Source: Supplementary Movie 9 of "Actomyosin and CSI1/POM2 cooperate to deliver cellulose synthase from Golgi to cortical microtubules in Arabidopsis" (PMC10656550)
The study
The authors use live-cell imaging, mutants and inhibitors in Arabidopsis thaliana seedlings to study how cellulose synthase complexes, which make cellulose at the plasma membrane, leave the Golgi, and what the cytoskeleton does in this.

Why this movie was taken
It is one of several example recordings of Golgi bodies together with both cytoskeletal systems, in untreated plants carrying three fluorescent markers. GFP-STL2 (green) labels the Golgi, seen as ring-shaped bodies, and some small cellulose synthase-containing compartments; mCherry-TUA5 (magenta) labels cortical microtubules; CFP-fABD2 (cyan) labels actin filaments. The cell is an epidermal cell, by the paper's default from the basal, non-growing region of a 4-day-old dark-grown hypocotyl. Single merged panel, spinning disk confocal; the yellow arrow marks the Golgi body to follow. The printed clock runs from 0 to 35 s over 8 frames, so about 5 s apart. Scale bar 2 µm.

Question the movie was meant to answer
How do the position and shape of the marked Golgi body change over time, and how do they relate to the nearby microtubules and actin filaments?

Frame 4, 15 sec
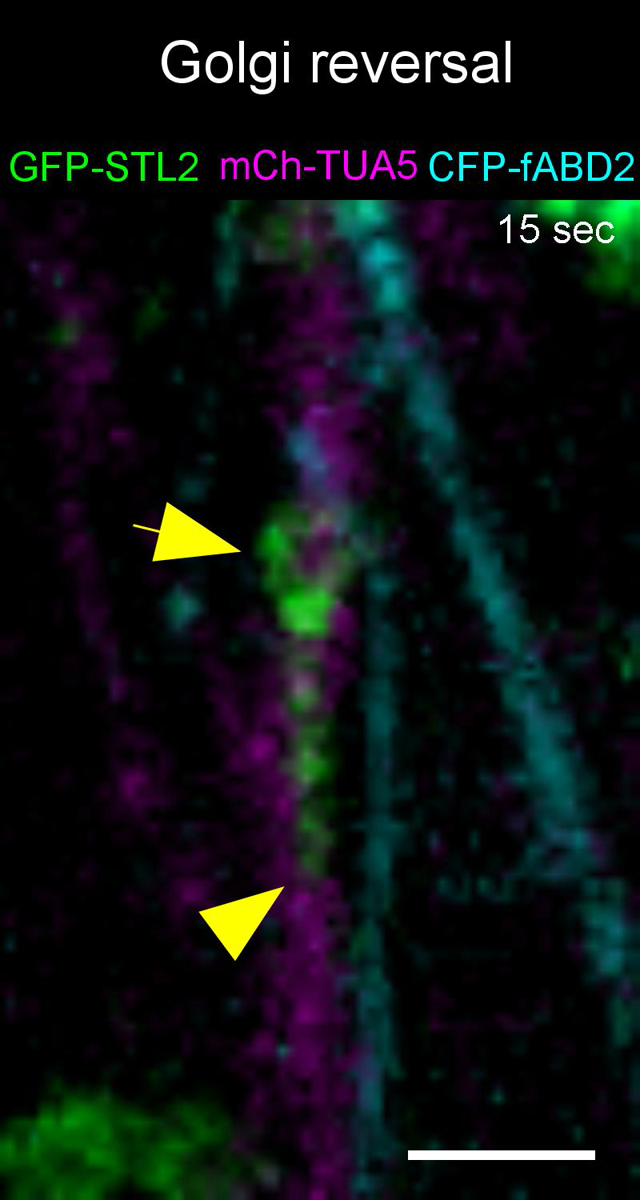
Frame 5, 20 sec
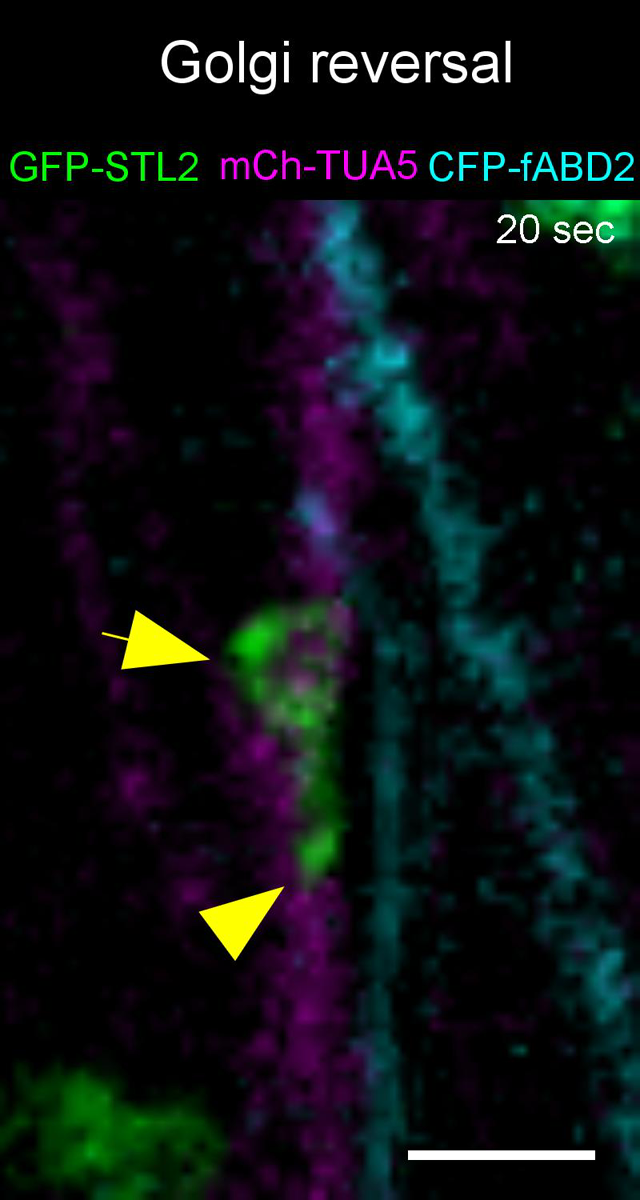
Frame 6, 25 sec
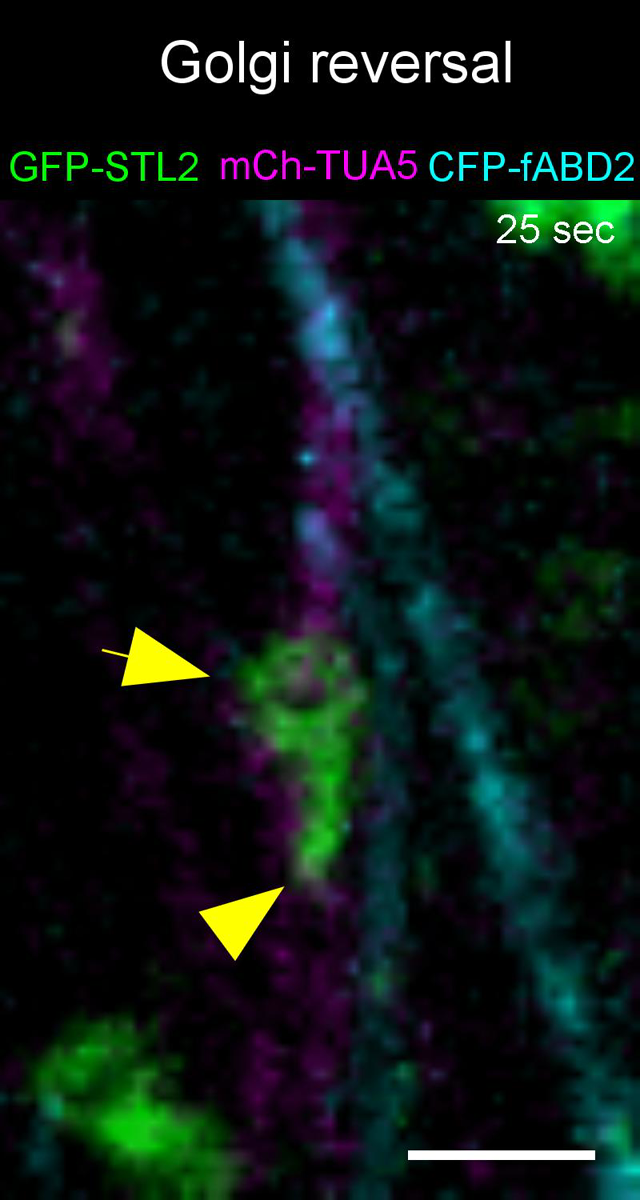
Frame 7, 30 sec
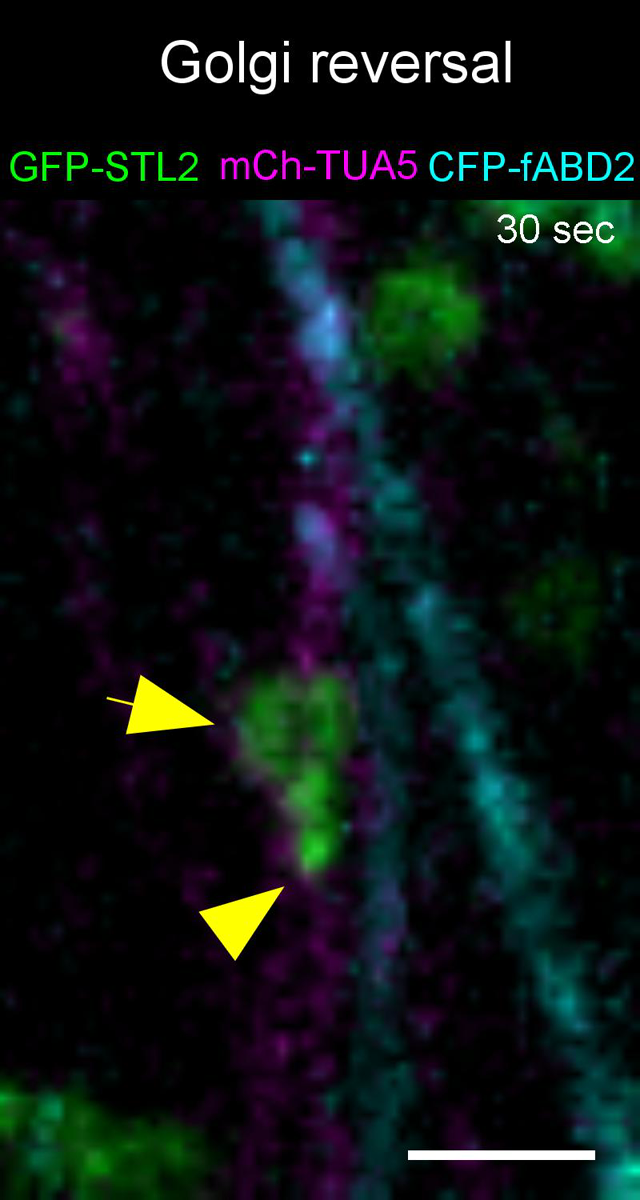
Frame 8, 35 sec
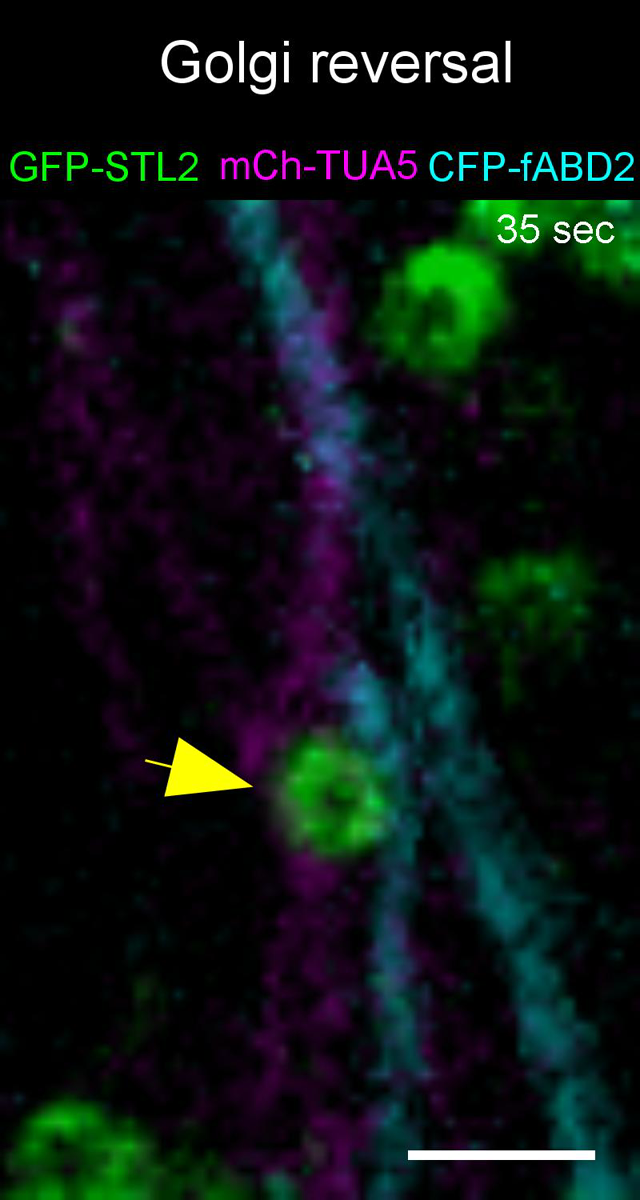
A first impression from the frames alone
The Golgi may reverse by riding on retracting actin, not by letting go of it. Seen: from 15 to 35 s the ring goes back about 2.6 µm, and the apparent free end of actin ahead of it goes back by a similar total. Their steps also rank alike: a sizeable move at 15-20 s, little at 20-25 s, and a large one by 35 s. By eye the gap between them stays near 1.3-1.7 µm. During the forward surge at 10-15 s, by contrast, the Golgi moved about 2 µm and the actin end only about 0.5 µm. Inference: the Golgi ran along actin going forward but stayed gripped to it going back, so sliding, buckling or shortening actin carried it. This would explain why the return is uneven (about 0.2, 0.07, 0.08, 0.17 µm/s) and speeds up as the tail disappears, which simple elastic recoil of the tail does not. It also revises my earlier suggestion that myosin released at the crossing. Limits: the end may not be the same one after 25 s, and fABD2 is not refreshed at 30 s.

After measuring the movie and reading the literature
Apparent actin retreat rests on re-used image
A Golgi body in this recording does back up toward its anchored membrane tail, but the actin filament said to carry it shows almost the same pixel pattern, shifted as a block, at 10, 15 and 20 s, so its early movement cannot be trusted as a measurement and the riding idea is not supported.

The tests this claim needs most cannot be run: there are no raw channels and no second reversal with actin marked (0 in the 3 other movies opened). The test that could be run, whether the actin is freshly imaged in each frame, came out against it.

A Golgi body pulling a membrane tail off a microtubule sometimes backs up. The first reader proposed that it rides on retreating actin, because the free end of an actin filament appears to retreat in step. As displayed, the totals do match: about 2.4 µm for each from 15 to 35 s. The steps match less well: Golgi 1.05, 0.36 and 1.02 µm, actin 0.69, 0.17 and about 1.7 µm. The gap is not constant, and the two large Golgi steps tie.

The deeper problem is the actin image. At 10, 15 and 20 s the left filament carries the same fine pixel pattern, moved as a block by (-72, +8) and then (+64, +8) pixels. Fine-texture correlation is 0.96 and 0.97, while the cable next to it and the background give values near zero at the same shifts. That is as high as the frame known to be repeated at 25-30 s. The same filament falls to 0.36 and 0.09 in later steps, and Movie 7 gives at most 0.34 in 8 of 8 pairs. Movie 8 is a caution: its filament gives 0.65-0.93, the highest with no shift. At 20-25 s the arm still matches (0.97). So only one step, 25-35 s, shows no carried-over actin image, and it spans a missing frame and a change of shape. I cannot say how the repeat arose; alignment, interpolation, assembly or compression would all do.

In my first version I took the joint movement of bend and tip as support for sliding. I withdraw that.

What stands is in the green channel. The Golgi reverses; the microtubules show no matching drift; the tail tip stays within about 0.13 µm from 15 to 30 s. This fits a Golgi drawn back to an anchored tail, and the paper's rise in reversals when myosin is weakened, but pull by the tail is not tested here either.

The paper draws the bent, shortened actin in Fig. 2a without discussing it. The nearest known work links mitochondrial arrest to local actin loss.

Verdict: a real Golgi reversal in 1 event; an actin coupling that rests mainly on re-used image content; a mechanism not supported.

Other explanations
1. True rigid sliding of the filament with the Golgi gripped to it (first reader), about 8%. For: arm and bend shift together, and the 25-35 s step, with no detected re-use, goes the same way (Golgi 1.0, actin about 1.7 µm). Against: identical fine texture; unequal last step; gap not constant; actin advanced only 0.7 µm while the Golgi surged 2.0 µm; limb texture gives no match at the required shift for 25-35 s (r 0.12 at the expected shift; 0.09).

2. Filament truly moved, and was passively dragged by the Golgi or moved by a shared flow, about 12%. For: the right cable sweeps left through the movie. Against: that sweep is sideways; the lower-left Golgi shows no sustained backward shift (centre y 1122, 1114, 1094, 1118, 1123, crowded and masked).

3. Different filament at 35 s, about 5% as the main account. For: 10 s gap, arm slope changes from 32 to 19 degrees. Against: again a bent arm on a vertical limb.

4. Golgi ran out of track, my earlier leading idea: now not testable. The filament reaches the top of the field at 0-5 s and ends at y about 478 at 10 s, but the 10 s actin belongs to the repeated set.

Percentages are judgement, not computed.

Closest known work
Nearest opened: PMC2694364 (passages), mitochondria in Arabidopsis root hairs: myosin and actin turnover together set movement, and arrest coincides with loss of associated actin. Same: organelle behaviour follows local actin. Differs: mitochondria, arrest, no tail.
PMC10656550 (opened): same event, actin drawn, not discussed.
PMC3953408 (passages): mitochondria turn on circular actin bundles; stable loops, not a moving end.
PMC13680970 (passages): indirect organelle movement; population level.
PMC5853478 (search result only): Golgi-ER tethering.
Left as new: nothing shown. Only an untested idea, that a plant Golgi can be carried backward by moving actin, which I did not find in 9 searches of open papers.

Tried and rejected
Withdrawn from my first version: that bend and tip moving together shows filament displacement; the re-used image explains it for 10-20 s. Also withdrawn as a leading account: running out of track.
Profile test for sliding: 15-20 s gave lag 64 px at r 0.99, which looked like proof of sliding until the texture and cable controls.
Ring-centre fits were unstable; leading edge used instead. A check returned nothing. Drift rejected.
Cannot be run: raw channels, a second reversal with actin, faster simultaneous imaging, actin drugs.

